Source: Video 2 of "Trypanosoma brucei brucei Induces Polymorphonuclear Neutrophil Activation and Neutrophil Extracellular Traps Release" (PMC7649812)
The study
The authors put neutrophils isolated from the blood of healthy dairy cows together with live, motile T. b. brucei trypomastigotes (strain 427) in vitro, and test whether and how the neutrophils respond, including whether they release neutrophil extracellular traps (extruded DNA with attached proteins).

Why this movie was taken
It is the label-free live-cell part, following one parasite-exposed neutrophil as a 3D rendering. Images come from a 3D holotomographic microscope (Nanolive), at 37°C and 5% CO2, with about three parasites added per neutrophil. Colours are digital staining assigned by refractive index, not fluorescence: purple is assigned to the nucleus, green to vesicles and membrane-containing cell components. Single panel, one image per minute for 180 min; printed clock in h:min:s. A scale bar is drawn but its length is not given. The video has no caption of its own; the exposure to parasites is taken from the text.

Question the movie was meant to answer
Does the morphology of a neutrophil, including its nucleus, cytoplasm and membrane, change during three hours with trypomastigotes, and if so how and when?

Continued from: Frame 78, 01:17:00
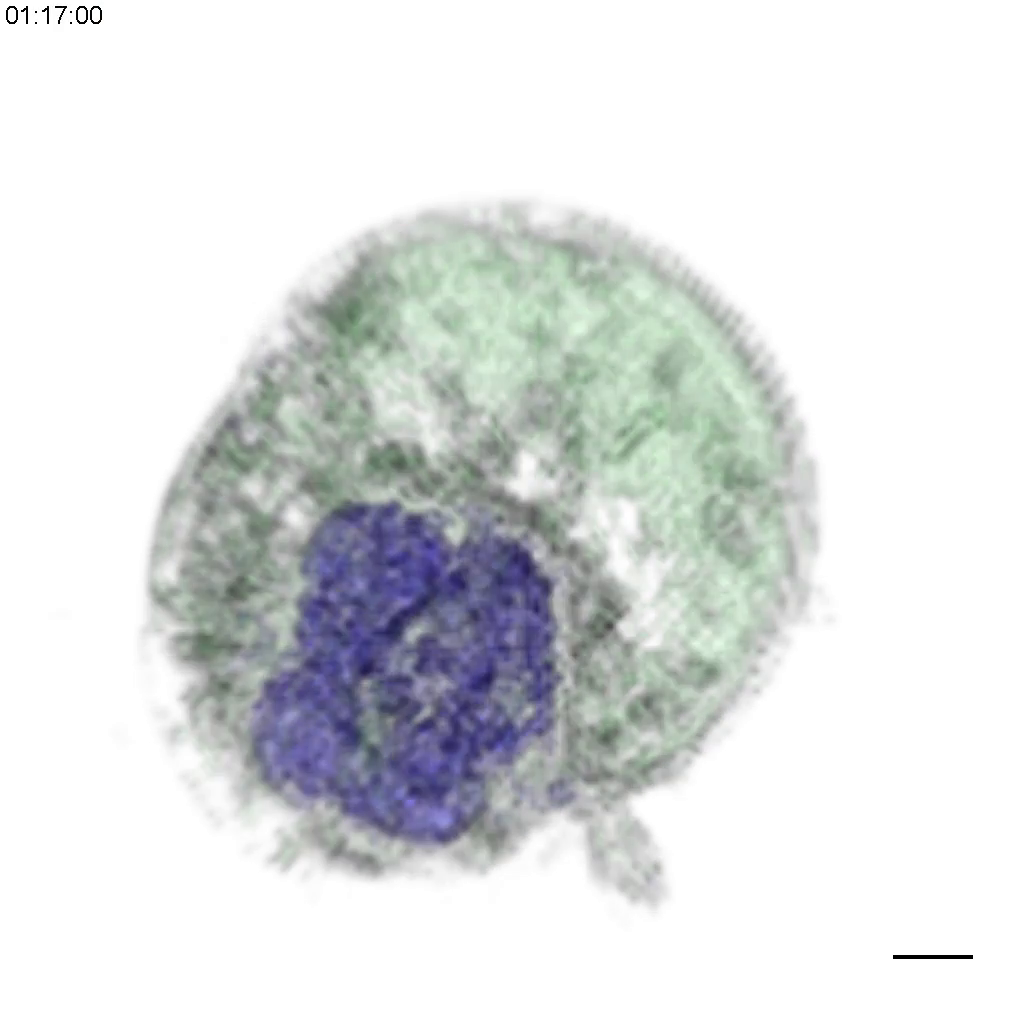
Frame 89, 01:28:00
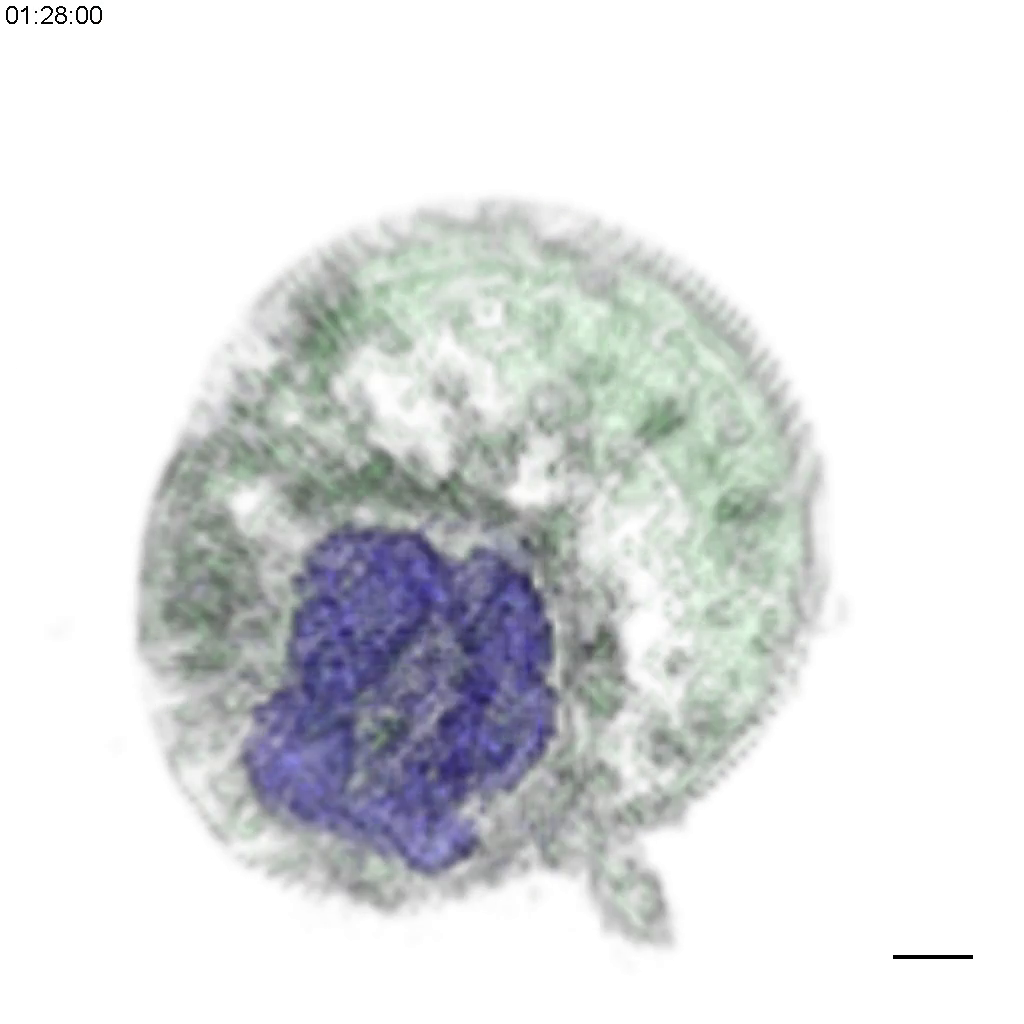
The neutrophil continues to lose cytoplasmic density between its nucleus and its organelle-rich front. The low-index gaps widen gradually, most clearly on the flank by 84 min, and by 88 min they form a broken, broader arc. The front's outer edge hardly moves, but the remaining organelle-rich band is narrower and patchier, with small ring-like bodies again visible, perhaps vesicles or vacuoles. Meanwhile the nucleus and rear margin shift away from the front, so rearward spreading may be thinning the middle of the cell. The companion recording points to a second process: SYTOX Green passes half of its final level at about 78 min and keeps climbing, so the membrane is leaking and soluble contents are probably escaping or being diluted.

The nucleus keeps its rounded lobes and overall size. Its pale centre varies from image to image without progressive filling, and the DNA dye still resolves a ring of lobes of unchanged extent, so the gaps grow without visible chromatin decondensation or NET release. A probable trypomastigote appears only at the field edge at 79 and 82 min, well away from the cell, so nearby contact does not explain the change. The brief apparent shrinkage at 82 min reverses by 84 min and probably reflects reconstruction, not contraction.

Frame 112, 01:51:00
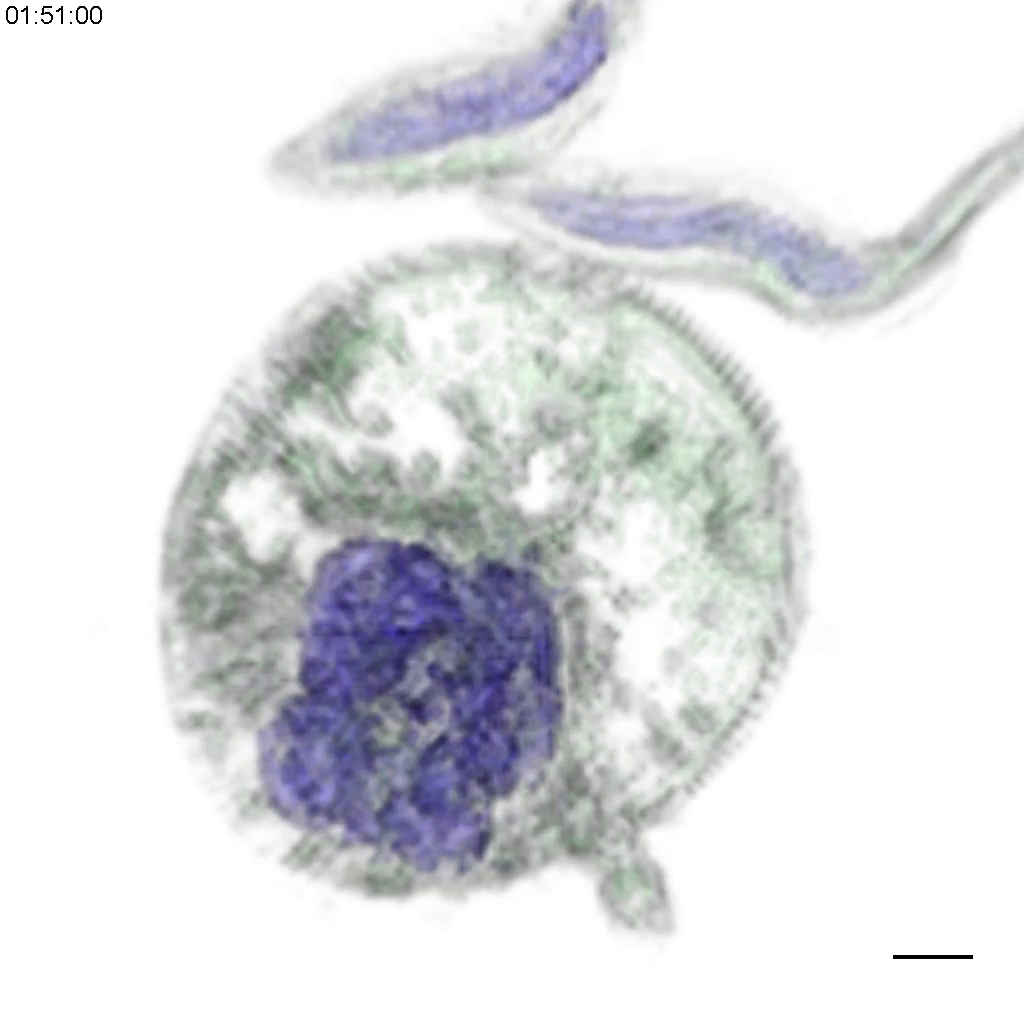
The neutrophil loses density through much of its front as its membrane leak nears completion. By 92 min the low-index gaps break into the organelle-rich band, and by 111 min they join across most of it, leaving small round bodies, probably granules or vesicles, standing out. SYTOX Green in the companion recording rises from about two thirds of its final level to near its plateau over this interval, so leakage and dilution of soluble cytoplasm are the best-supported cause; vacuole swelling or granule loss could contribute. The front edge draws in slightly and the flank's shoulder smooths into a rounder outline, but the footprint stays almost constant. Spreading has therefore stopped without the cell rounding up or detaching, as a passive, permeable cell might behave.

The nucleus does not change lastingly. Its pale centre narrows and breaks into patches in some images and reappears in others, its size is steady, and the DNA dye still shows lobes at 89 min, before it grows too bright to resolve well. There is no swelling or NET release.

Parasites reach the field edge by 95 min, after the clearing spread. One touches the rim with its tip at 104 min, and two lie against or near the front from 107 min, but no phagocytic cup forms.

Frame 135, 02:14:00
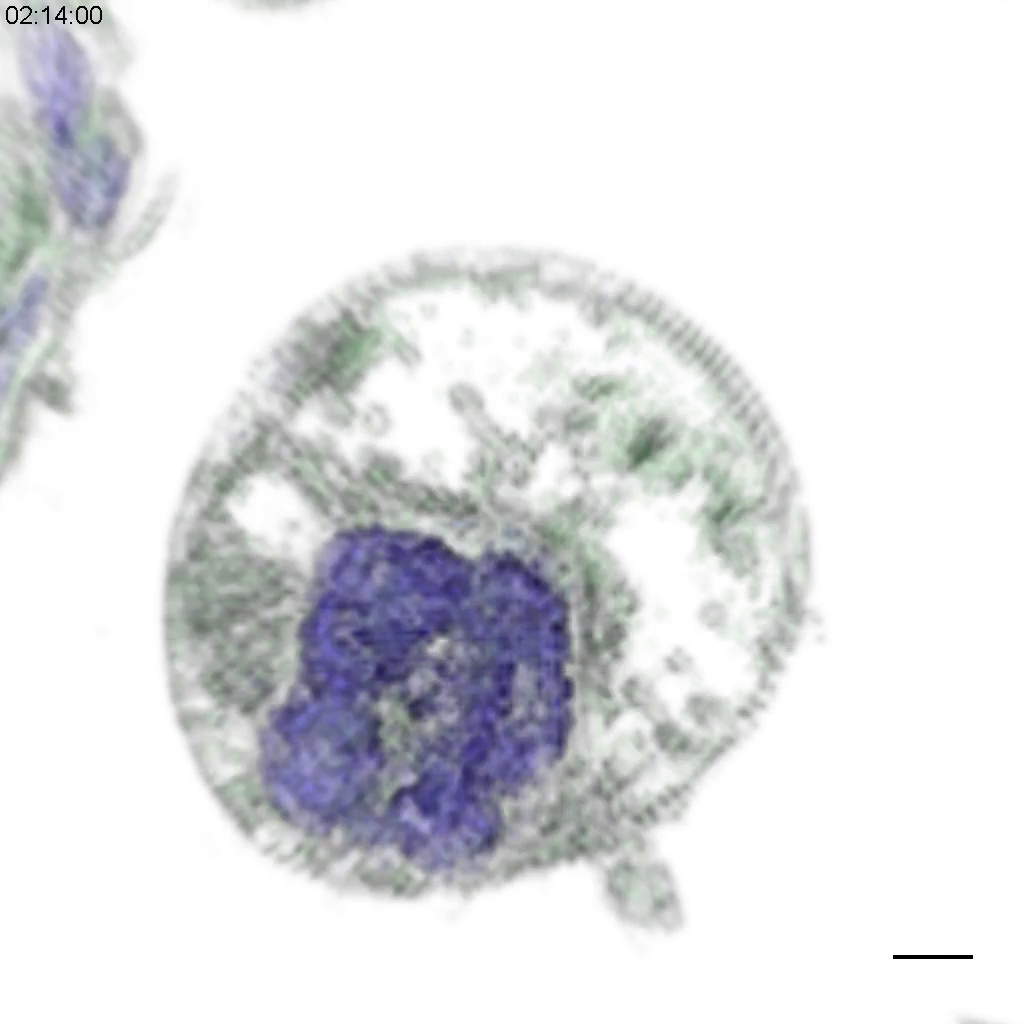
The neutrophil is now a permeable shell whose front continues to lose refractive signal with little change in outline. By 131 min the low-index gaps reach close to the rim, and by 134 min the diffuse membrane-rich haze beneath the front has largely broken up. A thin cortical shell, scattered round bodies and a denser band around the nucleus remain. The rim looks continuous, but SYTOX Green in the companion recording has reached its plateau, so the membrane no longer excludes the dye. Loss and dilution of soluble cytoplasm through it is therefore likelier than vacuole merging or regulated granule discharge.

The nucleus keeps its lobes and size. The pale centre remains and one lobe is distinctly rounded at 134 min. No DNA-dye strands extend from the cell, so there is no sign of NET release.

Two trypomastigotes slide along the front, one lying against the rim at 116 min, and leave its flank by about 120 min. At 122 min a parasite tip nearly meets the rim, which peaks slightly toward it, perhaps a brief tether. The peak is gone a minute later, so nothing was captured. Clustered parasite segments appear at 134 min, away from the cell.

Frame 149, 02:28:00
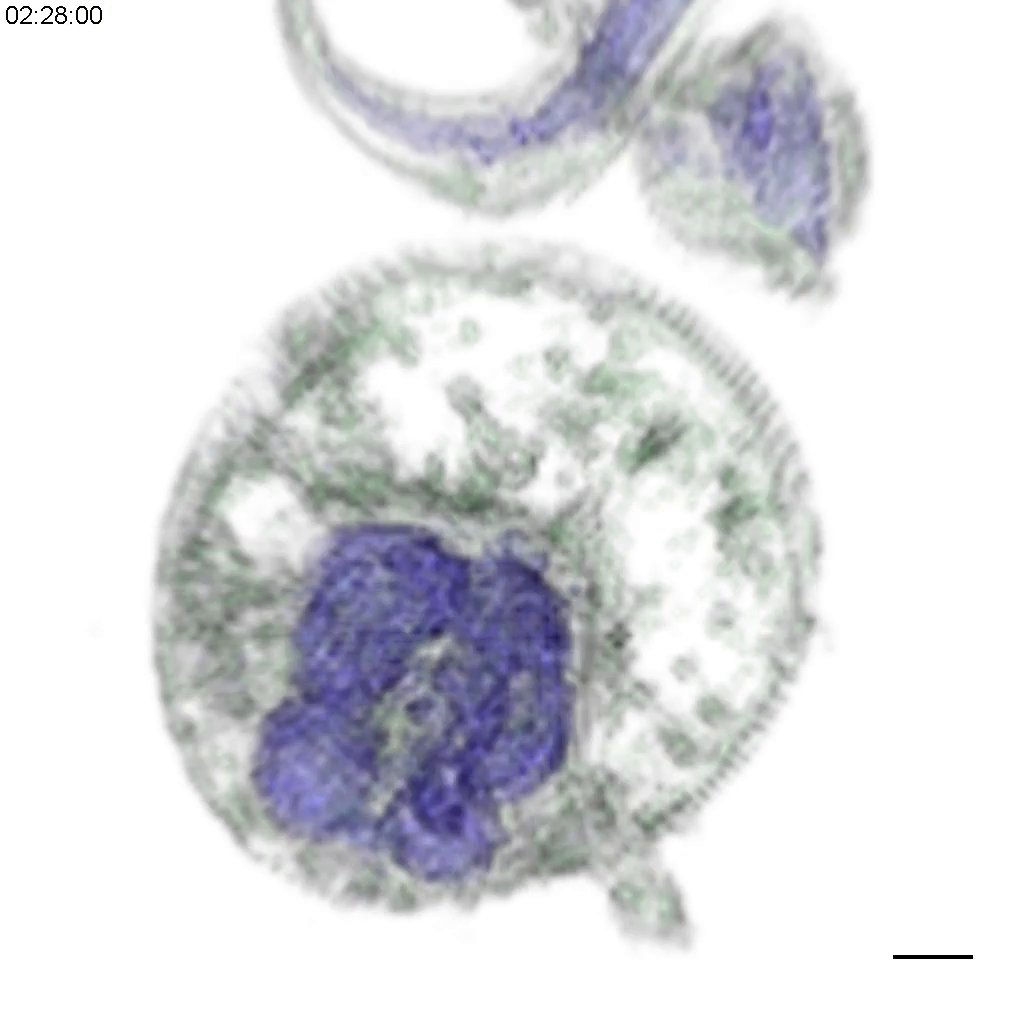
The neutrophil has settled into a nearly static state that is most simply read as a dead or dying cell, and it does not respond even when a parasite reaches its membrane. The clearing of its front has levelled off: the low-index gaps, dense perinuclear band and even individual round bodies keep almost the same positions for 14 minutes. Granules in active neutrophils usually move about, so transport has probably stopped. The rim still looks continuous, but the cell is not intact: SYTOX Green in the companion recording stays at its plateau, so the membrane remains permeable. Slight size changes reverse between images.

A trypomastigote's tip touches the rim at 141 min, above a small dense spot that is gone by 143 min. A folded parasite then appears pressed against the front at 146 min, but is separate by 148 min. No cup, pseudopod or lasting tether forms. A permeabilised cell would not be expected to make one, so these contacts cannot show that the parasite evades capture.

The nuclear lobes look smoother at times, but they stay distinct around a paler centre, without sustained swelling or NET release.

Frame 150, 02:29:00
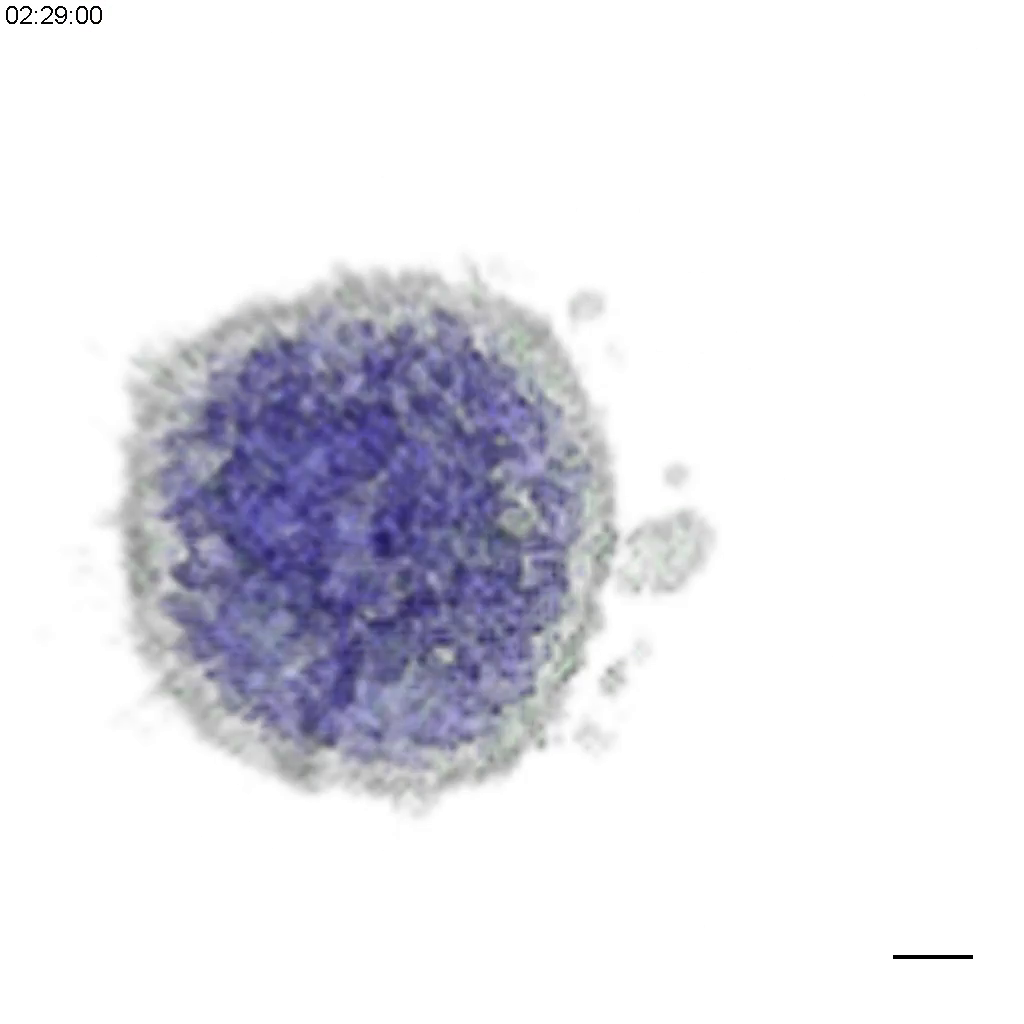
The neutrophil shown here is the same cell at the beginning of the experiment, not a cell that has rounded up within a minute. The outline drops to little over half its area, the cleared front disappears, and both neighbouring parasites vanish at once, which no contraction would cause. The companion recording settles the order: it opens with this rounded cell, follows it through polarisation, spreading and clearing, and never shows it rounding up afterwards. The printed sequence has therefore been wrapped round, and the images from here precede printed time zero.

Read in that order, this is the neutrophil newly in contact with the parasite suspension: spherical, unpolarised, inside a fuzzy membrane-rich rim. The coarse nucleus-assigned mass that fills it is not chromatin that has burst its envelope. DRAQ5 in the companion recording shows a compact, segmented ring inside this rounded outline, and SYTOX Green is excluded, so the nucleus is lobed, the membrane intact, and dense granules account for the rest of the mass. Small bodies lie around the cell, one beside its flank; they could be blebs, vesicles or debris.

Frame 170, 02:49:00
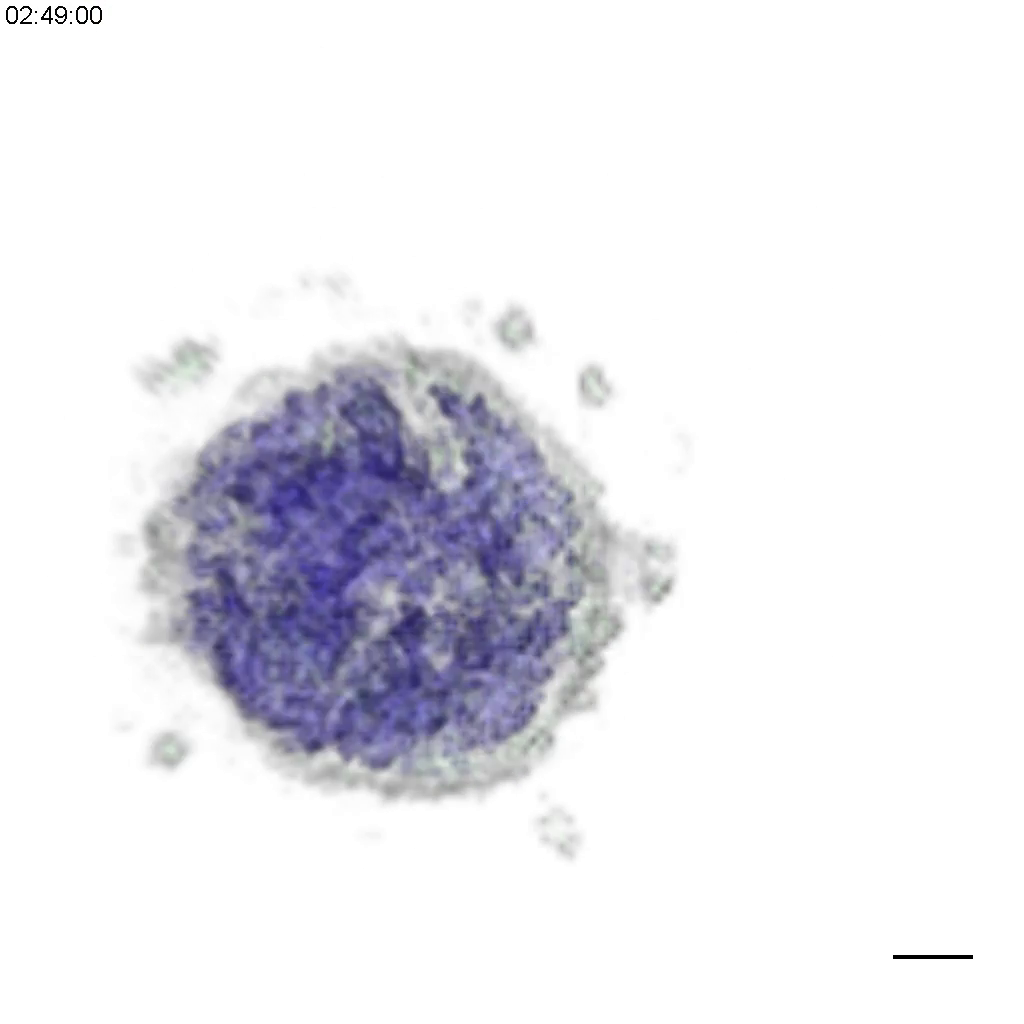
The neutrophil stays rounded and unpolarised, but it is slowly contracting and its surface is active. Its footprint shrinks by about a sixth over these 20 minutes, too steadily to be minute-to-minute variation. In the true order of the recording this is the cell's early phase, before it spreads, so the shrinkage may reflect cortical tightening or volume loss rather than collapse of a spent cell.

The neighbouring body meets the rim by 154 min and stays on that flank as a projection, while smaller bulges and points change around the margin. By 169 min several small membrane-rich bodies surround the cell, probably shed vesicles or blebs, though drifting debris could look similar. Stimulated human neutrophils also shed a halo of vesicles early in activation (PMC10418979). A rounded pale pocket inside, perhaps a vacuole, is clear at 156 min but does not persist.

The nucleus-assigned mass shows no lobes, but DRAQ5 in the companion recording still outlines a segmented ring, so granules are hiding them. SYTOX Green stays excluded, and there is no NET release. A trypomastigote crosses the field corner at 158 min, and faint streaks at 152 and 166 min may be others, all without contact.

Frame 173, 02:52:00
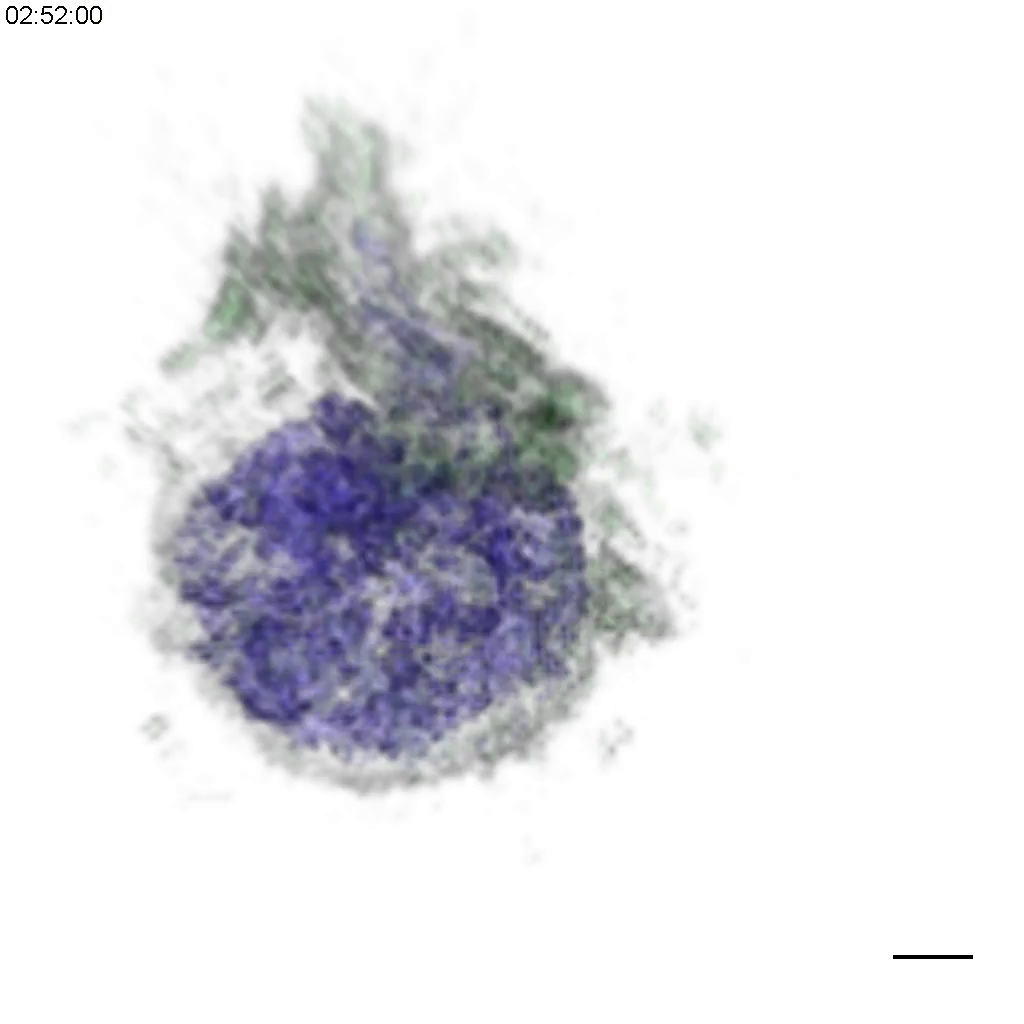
The neutrophil, still rounded, meets something that forms a plume on one side, the first image that could suggest expulsion of its contents. Through 171 min the cell has a closed rim. One minute later a branched, fibrous plume about as long as the cell body projects from it, and the rim there is no longer distinct. The plume is mostly membrane-rich, with a thin nucleus-assigned streak running out from the cell.

Local membrane rupture could produce this, releasing cytoplasm, granules and perhaps chromatin, as in NET release. The companion recording argues against it: the same plume is visible as a blurred fan, but it carries no detectable DRAQ5 or SYTOX Green, and the nucleus stays a compact, segmented ring in a cell that still excludes SYTOX. The streak is no evidence of DNA, because this assignment also marks parasites. A fast-beating trypomastigote, smeared during acquisition as it lies against or over the cell, would give a similar streaked core and haze and is the better explanation.

The nucleus-assigned mass remains large and the opposite rim intact, so the cell has not emptied. A lasting plume would favour release; sudden disappearance would favour a parasite.

